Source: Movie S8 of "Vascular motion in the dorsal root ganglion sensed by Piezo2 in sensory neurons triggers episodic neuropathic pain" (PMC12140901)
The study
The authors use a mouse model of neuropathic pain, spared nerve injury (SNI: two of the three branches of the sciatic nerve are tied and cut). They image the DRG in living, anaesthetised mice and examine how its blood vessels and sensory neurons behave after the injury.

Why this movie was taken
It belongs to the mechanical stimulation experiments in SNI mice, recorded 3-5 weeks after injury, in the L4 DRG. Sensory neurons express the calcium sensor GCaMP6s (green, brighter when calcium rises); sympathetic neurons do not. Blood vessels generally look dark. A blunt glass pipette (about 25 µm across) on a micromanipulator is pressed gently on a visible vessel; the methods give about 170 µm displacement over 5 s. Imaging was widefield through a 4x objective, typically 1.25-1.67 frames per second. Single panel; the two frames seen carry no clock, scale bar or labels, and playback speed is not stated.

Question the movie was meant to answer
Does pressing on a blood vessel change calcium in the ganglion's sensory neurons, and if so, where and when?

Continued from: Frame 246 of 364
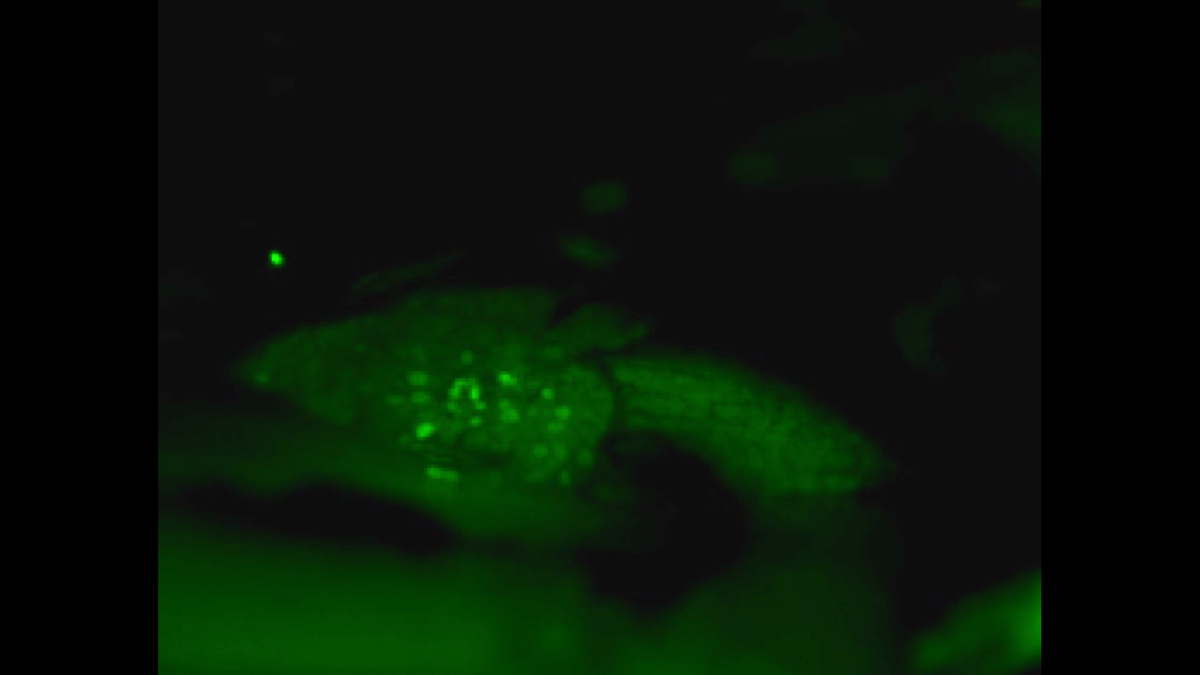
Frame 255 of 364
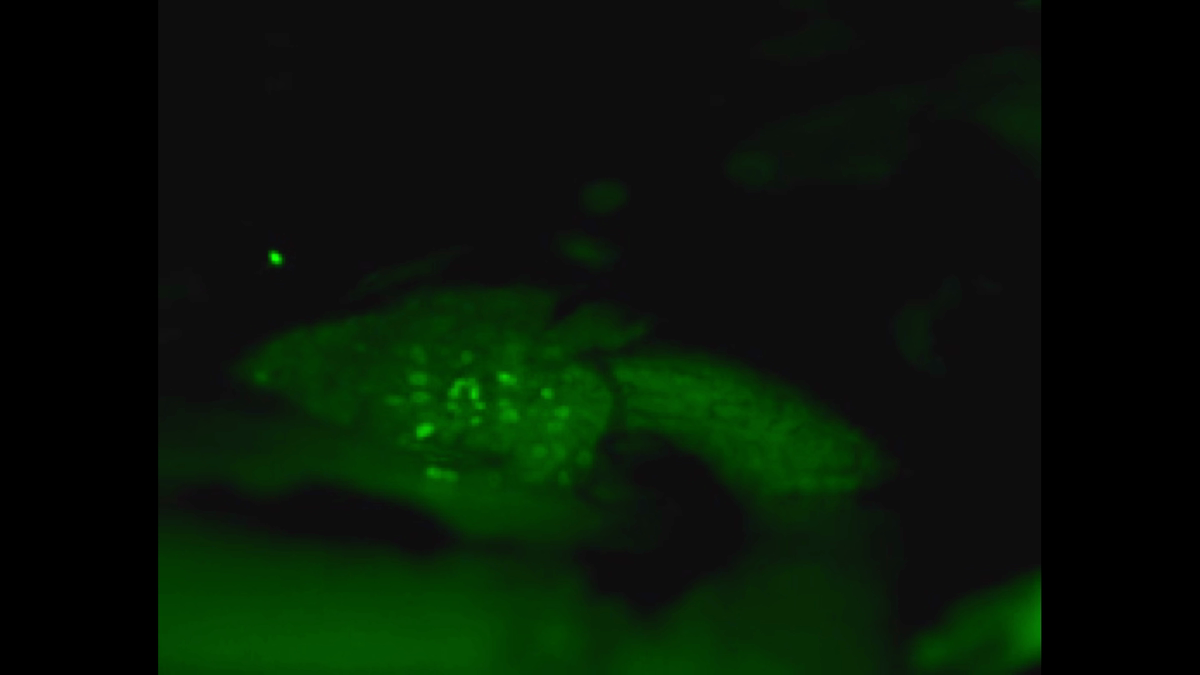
The sensory neurons hold their calcium response in a plateau: no new cell body lights up, and the active group neither spreads nor collapses. The same neurons stay bright, including a small arc of cells around a darker centre and the pair below the fine dark lines. A few cells on the flanks and near the curved dark line look slightly dimmer, but this barely exceeds frame-to-frame variation.

These frames hold only seven new images, about 4-6 s at the typical capture rate. After a brief burst, GCaMP6s would be expected to dim noticeably over that time, so the persistent glow favours repeated firing, continuing calcium entry or impaired clearance. Without electrical recording, these cannot be separated. The outward advance has at least paused, as it might if a diffusing signal such as ATP fell below the level needed to recruit more cells, though a slower advance could be missed here. The dark patch at the start site is unchanged, so the pipette has probably not been withdrawn, or its dent remains; whether it still presses cannot be told.

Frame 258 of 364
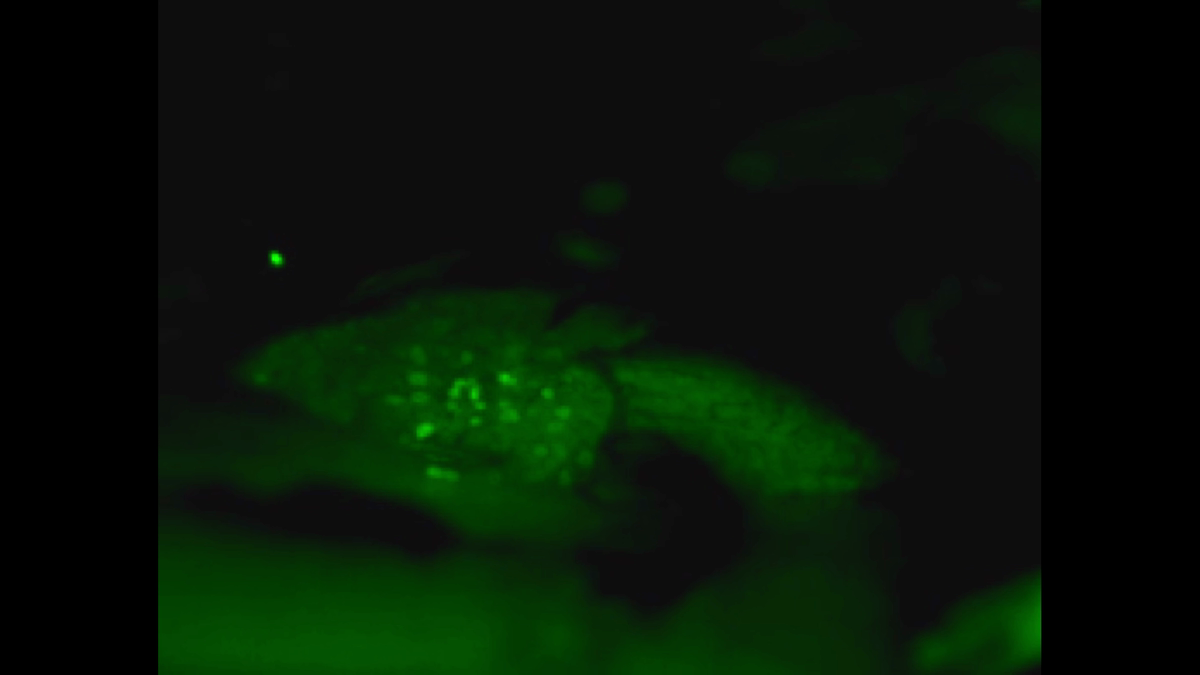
The sensory neurons keep their calcium raised, and the plateau simply continues. Two of these three frames repeat frame 255, so only one new image is added, under a second at the typical capture rate. In it the arc of cells around the darker centre, the bright cell below it and the neurons toward the curved dark line all stay lit, and no new cell body joins. The pair below the fine dark lines looks slightly dimmer, but the ganglion also shifts by a hair, so that difference is too small to count as falling calcium.

So short a step cannot test whether calcium is decaying. The dark patch at the start site is unchanged, giving no sign of a fresh press or of withdrawal. The arch and the far tip of the ganglion remain without responding cells.

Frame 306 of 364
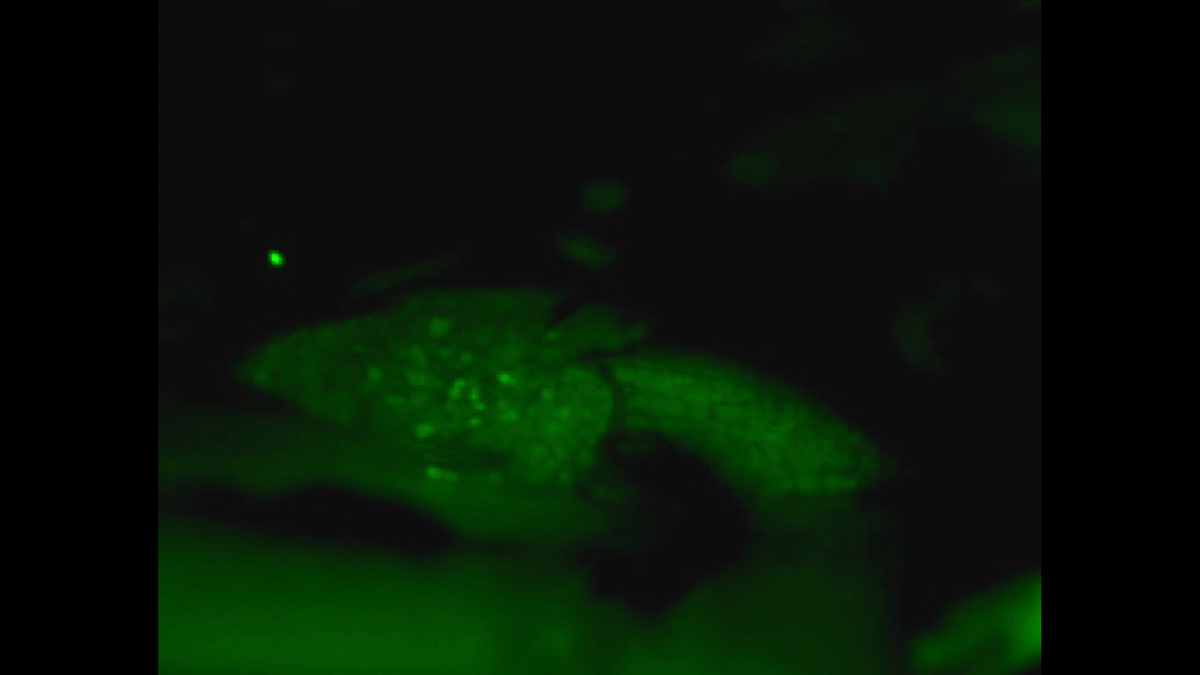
The sensory neurons are slowly recovering as a group, yet single cells at the edge are still being recruited. Over roughly 19-26 s at the typical rate, neurons near the curved dark line fade most, several almost into the background mottle, while the arc around the darker centre and the pair below the fine dark lines dim but stay visible. The particle stays sharp, so lost focus is an unlikely cause; calcium is probably being cleared as firing or calcium entry wanes. Some bleaching of the sensor could add to the dimming.

Meanwhile, one neuron well above the cluster brightens by frame 274 and holds, and a fainter one on the flank away from the dark line emerges by about 290. Bleaching cannot explain these rises. The pause I suggested at frame 255 was therefore only a lull, too short to judge such a slow advance.

Isolated late cells around a fading core fit a weakening relayed or diffusing signal reaching sensitive neurons, though delayed spontaneous firing after SNI is possible. The dark patch at the start site remains throughout, so the fading happens without visible withdrawal of the pipette. The arch still shows no responding cell bodies.

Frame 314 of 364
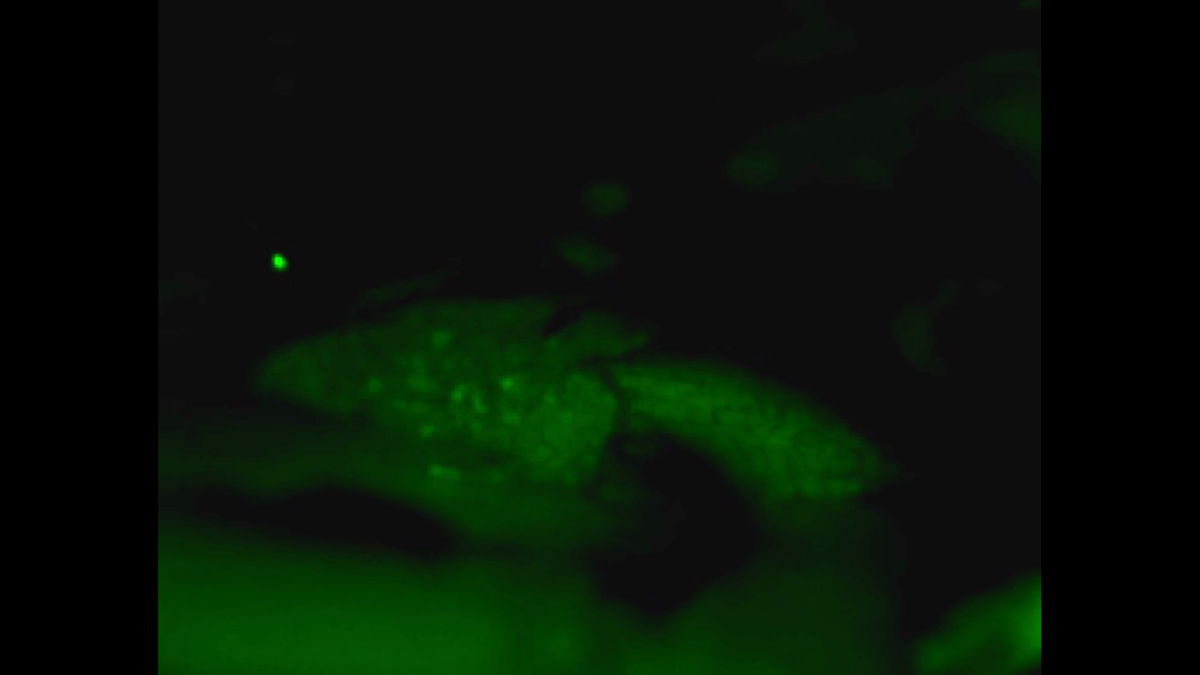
The sensory neurons hold their fading calcium response while the ganglion abruptly moves. Up to frame 313 the arc of cells, the pair below the fine dark lines and the late-recruited neuron above the cluster stay lit with little change, and no new cell joins. About 4-5 s at the typical rate is too short to show the slow recovery clearly.

Then, within one frame, the far tip pulls inward and the upper margin sinks by about a cell width, while the arch and the particle move only a fraction of that and the deeper dark band not at all. The ganglion is therefore compressed or tilted rather than carried along whole. The particle stays sharp, so a simple refocus is unlikely. A deep breath or twitch, or the pipette pressing or withdrawing, could do this; the dark patch at the start site is still present.

Many neurons blur and dim together at that jump, far faster than their earlier decline, so this is probably tissue movement or tilt, not calcium clearance. No cell body brightens in response yet.

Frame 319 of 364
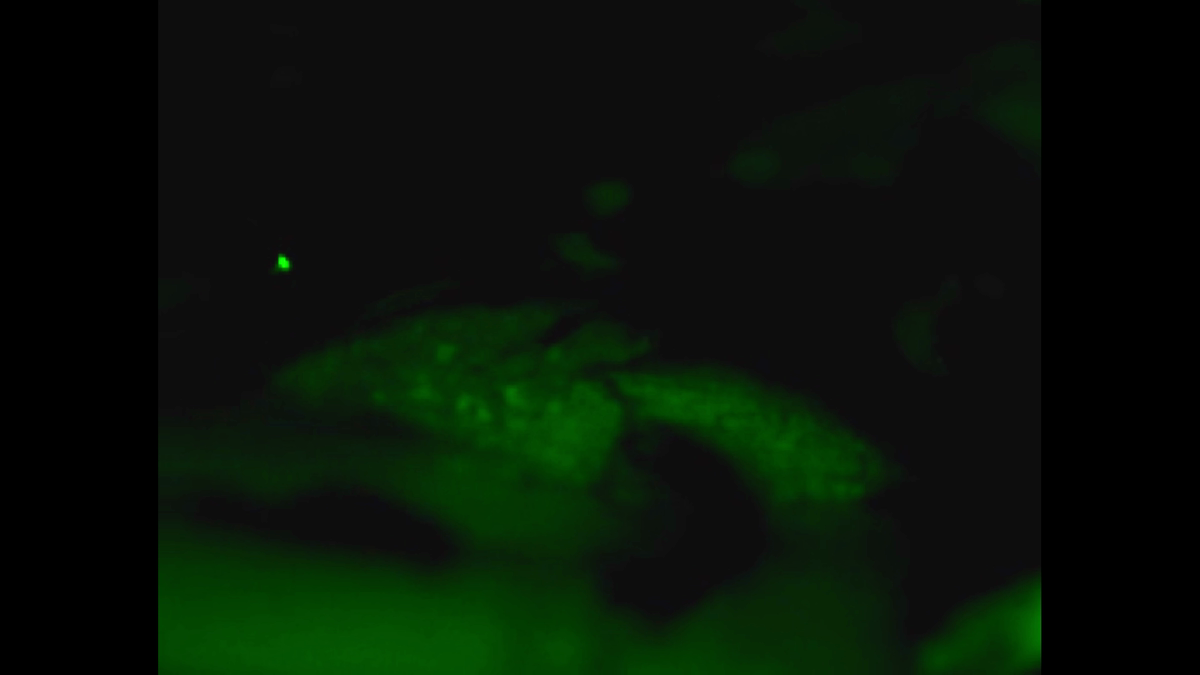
The ganglion keeps deforming, while its sensory neurons show no new calcium response. Only three new images fall in this interval, about 2 s at the typical rate; over them the far tip draws in further and the upper margin sinks in steps. The late-recruited neuron and the arc of cells shift toward the lower margin, but the pair there moves far less, so the cell layer is being compressed or rolled. The far end of the arch barely moves. The particle stays sharp, so this is real displacement rather than refocusing, and because it builds without rebounding, the breath or twitch I offered at frame 314 is less likely.

The compact dark patch at the start site and the fine lines beside it, present since the response began, are lost by frame 319. Withdrawal of the pipette, with the ganglion relaxing as its dent is released, would explain both; slow settling of the tissue, or blur, remains possible.

The pair fades by frame 318 and is lost at 319 as its surroundings blur and darken. Such abrupt loss after a long-lasting glow is probably tilting or covering of those cells rather than calcium clearance. The arc stays visible but softer, so its calcium has probably not collapsed.

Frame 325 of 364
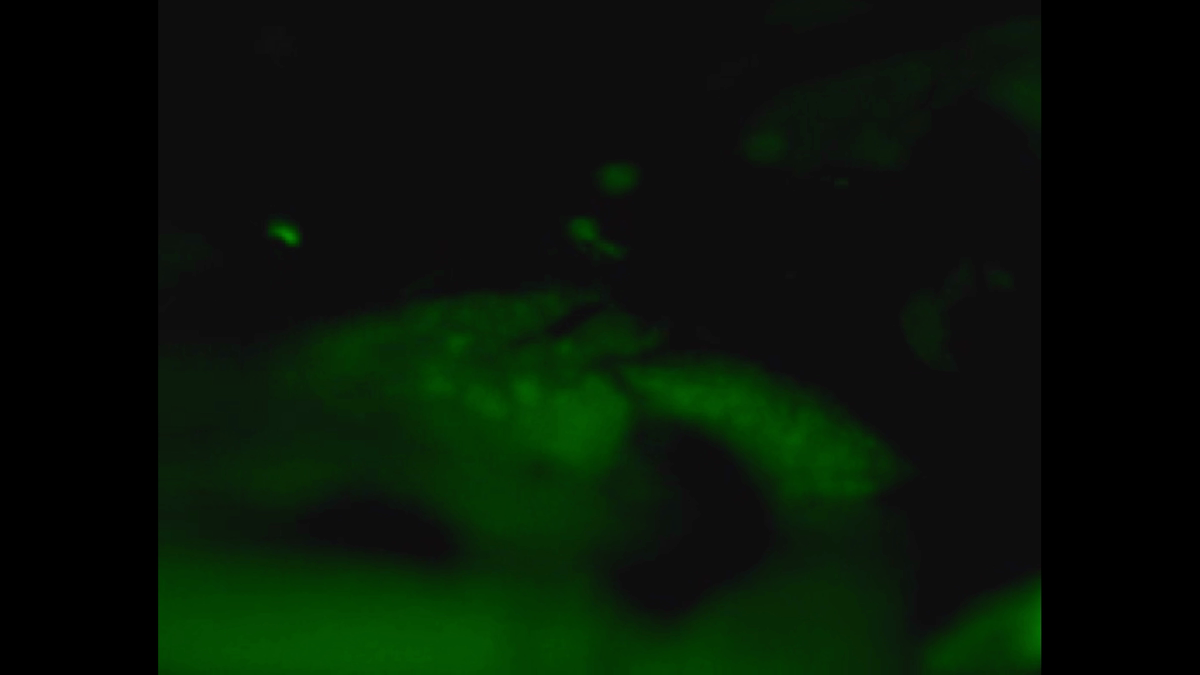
The sensory neurons show no new calcium response while the ganglion and its surroundings keep shifting. The neurons seen at frame 319, including the arc and the late-recruited neuron, remain visible but blur together. The arc merges into one patch by frame 320, while tissue fragments beyond the ganglion sharpen. That opposite change favours tilt and defocus over falling calcium, although a slow decline could be hidden. The pair at the lower margin does not reappear, so its calcium is unknown.

The upper margin now rises rather than sinks, and the fragments and particle move the same way. The particle travels farthest and smears at 325 as movement quickens, whereas the arch moves less and the deeper band hardly at all. The whole exposed surface therefore seems to be tilting, weakening my frame 319 case for a push confined to the ganglion. A postural shift or twitch is plausible again, though a pipette dragging the tissue remains possible; no contact is visible. Small responses could now be missed.

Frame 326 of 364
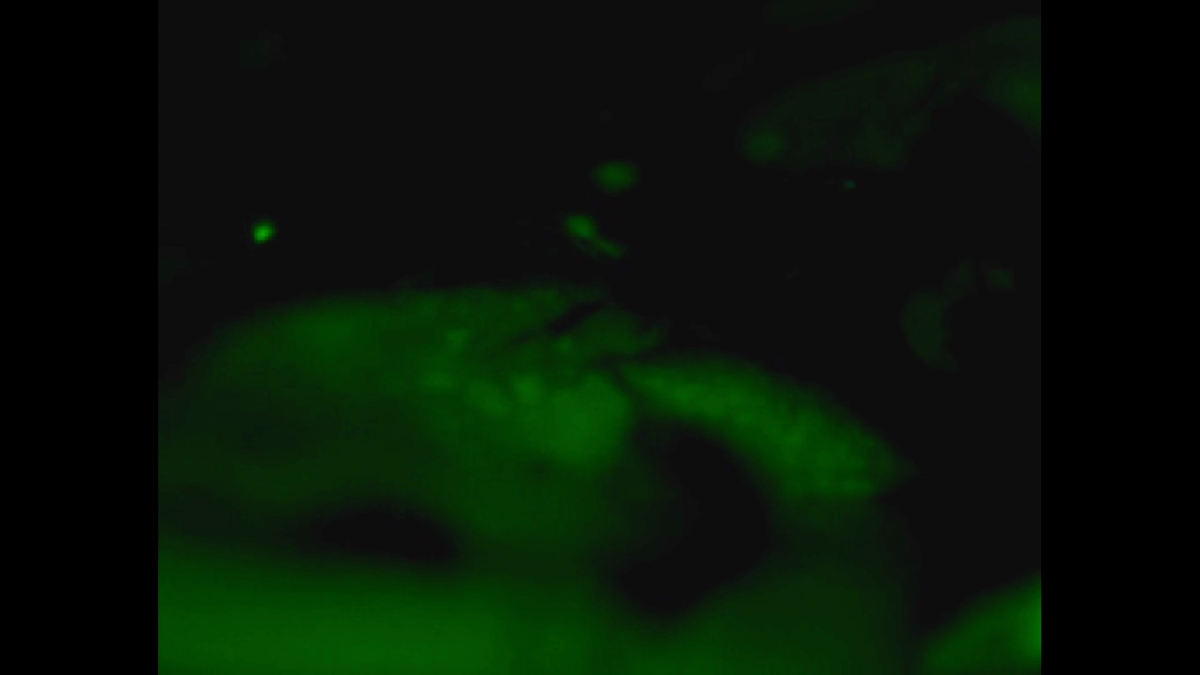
The far end of the ganglion springs back outward, while its sensory neurons show no new calcium response. Within one frame, under a second at the typical rate, the far tip extends and its upper margin rises, partly reversing the inward pull that began near frame 314. The particle beyond the ganglion moves the same way and becomes compact again, so the fast motion may be ending. The neurons near the fine dark lines shift only slightly and the arch stays put.

This fits elastic recoil as a force is released, either by the pipette or by a relaxing body movement; neither is visible. My frame 319 argument against a twitch, that the motion did not rebound, no longer holds.

The broad glow at the far tip has no cell outlines and appears with the tissue, so it is probably returning, out-of-focus tissue rather than calcium entry. The pair at the lower margin has not reappeared.

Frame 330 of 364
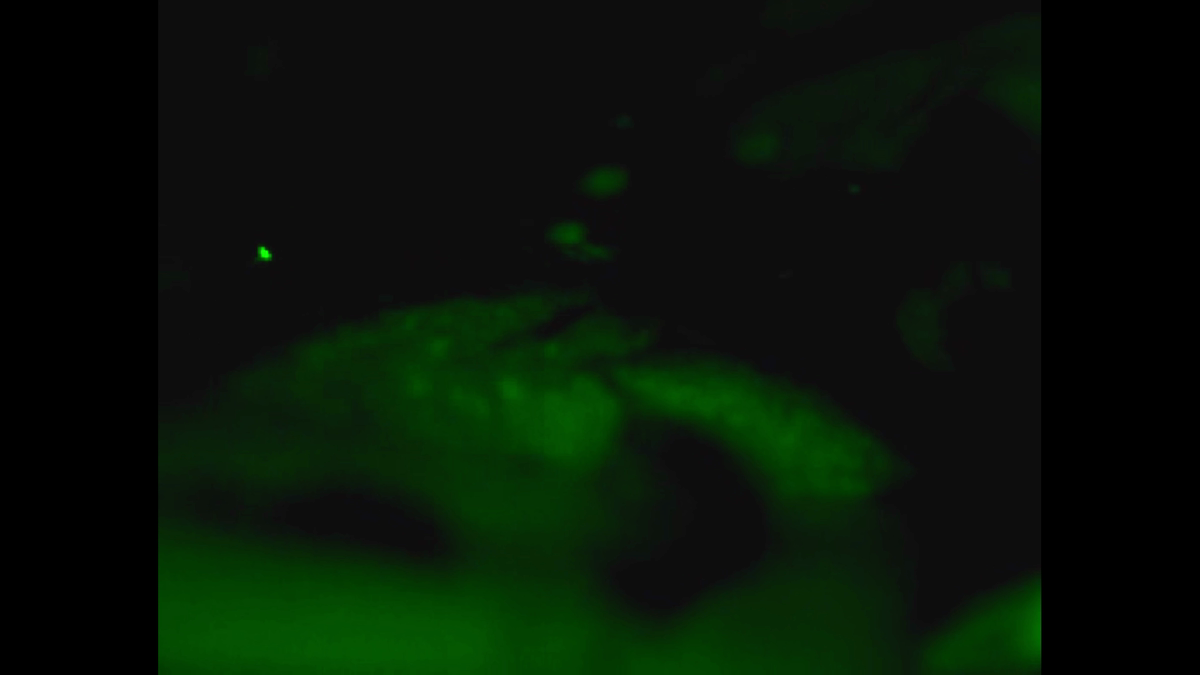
The far end of the ganglion draws in again, while its sensory neurons show no new calcium response. By frame 327 the far tip has lost its broad glow and the neurons near it have blurred. By 330 the tip tapers and sinks further, but several cell bodies re-emerge in much the same arrangement as at 326. They sharpen together, so returning focus explains their brightening better than new firing. Their persistence suggests that calcium has not abruptly collapsed, although some of this signal could be resting GCaMP6s.

The recoil at frame 326 was therefore brief, and my suggestion that the motion was ending was wrong. The particle and the tissue fragments beyond the ganglion shift too, while the arch barely moves. Back-and-forth motion reaching beyond the ganglion favours body movement or shifting tissue over one clean pipette release, though repeated pushing remains possible.

A bright spot appears at the lower margin at 327 and is gone by 330. It may be the lost pair tilting briefly into view, which would support concealment rather than calcium clearance.

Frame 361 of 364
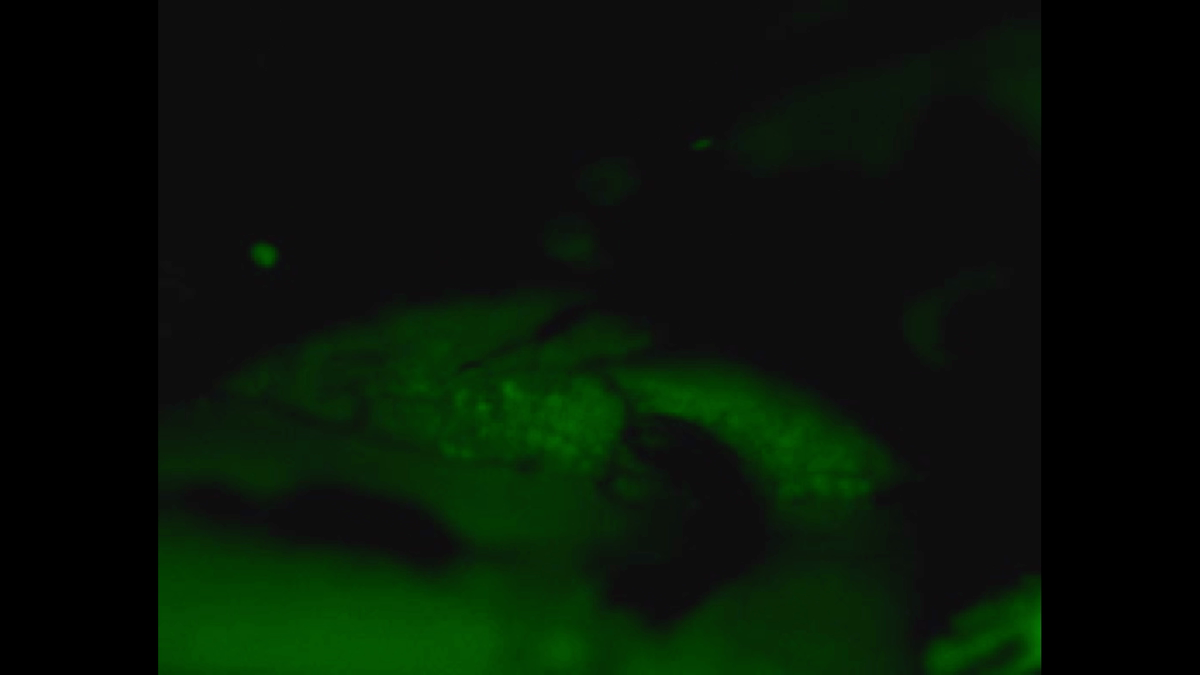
The sensory neurons come back into view with some calcium probably still raised, but without a clear new response. By frame 335 their outlines are almost lost while the fragments beyond the ganglion are sharp. By 340 the particle and fragments blur as the striated bundles and lower-margin cells sharpen. Many central neurons then resolve together through 361, while the particle barely changes position. This is a focus sweep to a deeper plane, not synchronous firing.

A pair at the lower margin, probably the one lost at frame 319, is visible again from 340, which favours concealment or defocus over calcium clearance. An arc of cells resembling the earlier one also returns, so part of the response may have outlasted the movement, although resting GCaMP6s contributes.

The ganglion has kept a changed shape. The far tip regains its extended outline, but the cleft in the outer strip is open, a dark line with a small loop bounds the lower margin, and the pair lies about a quarter closer to the late-recruited neuron and the arc than at frame 313. This is much the shape seen at frames 54-60, before the response, so the movement from frame 314 was real and probably let the ganglion relax after the pipette was withdrawn. The marginal line is probably a vessel. The arch's far limb shows rounded patches, probably neurons, so the arch is not purely nerve.

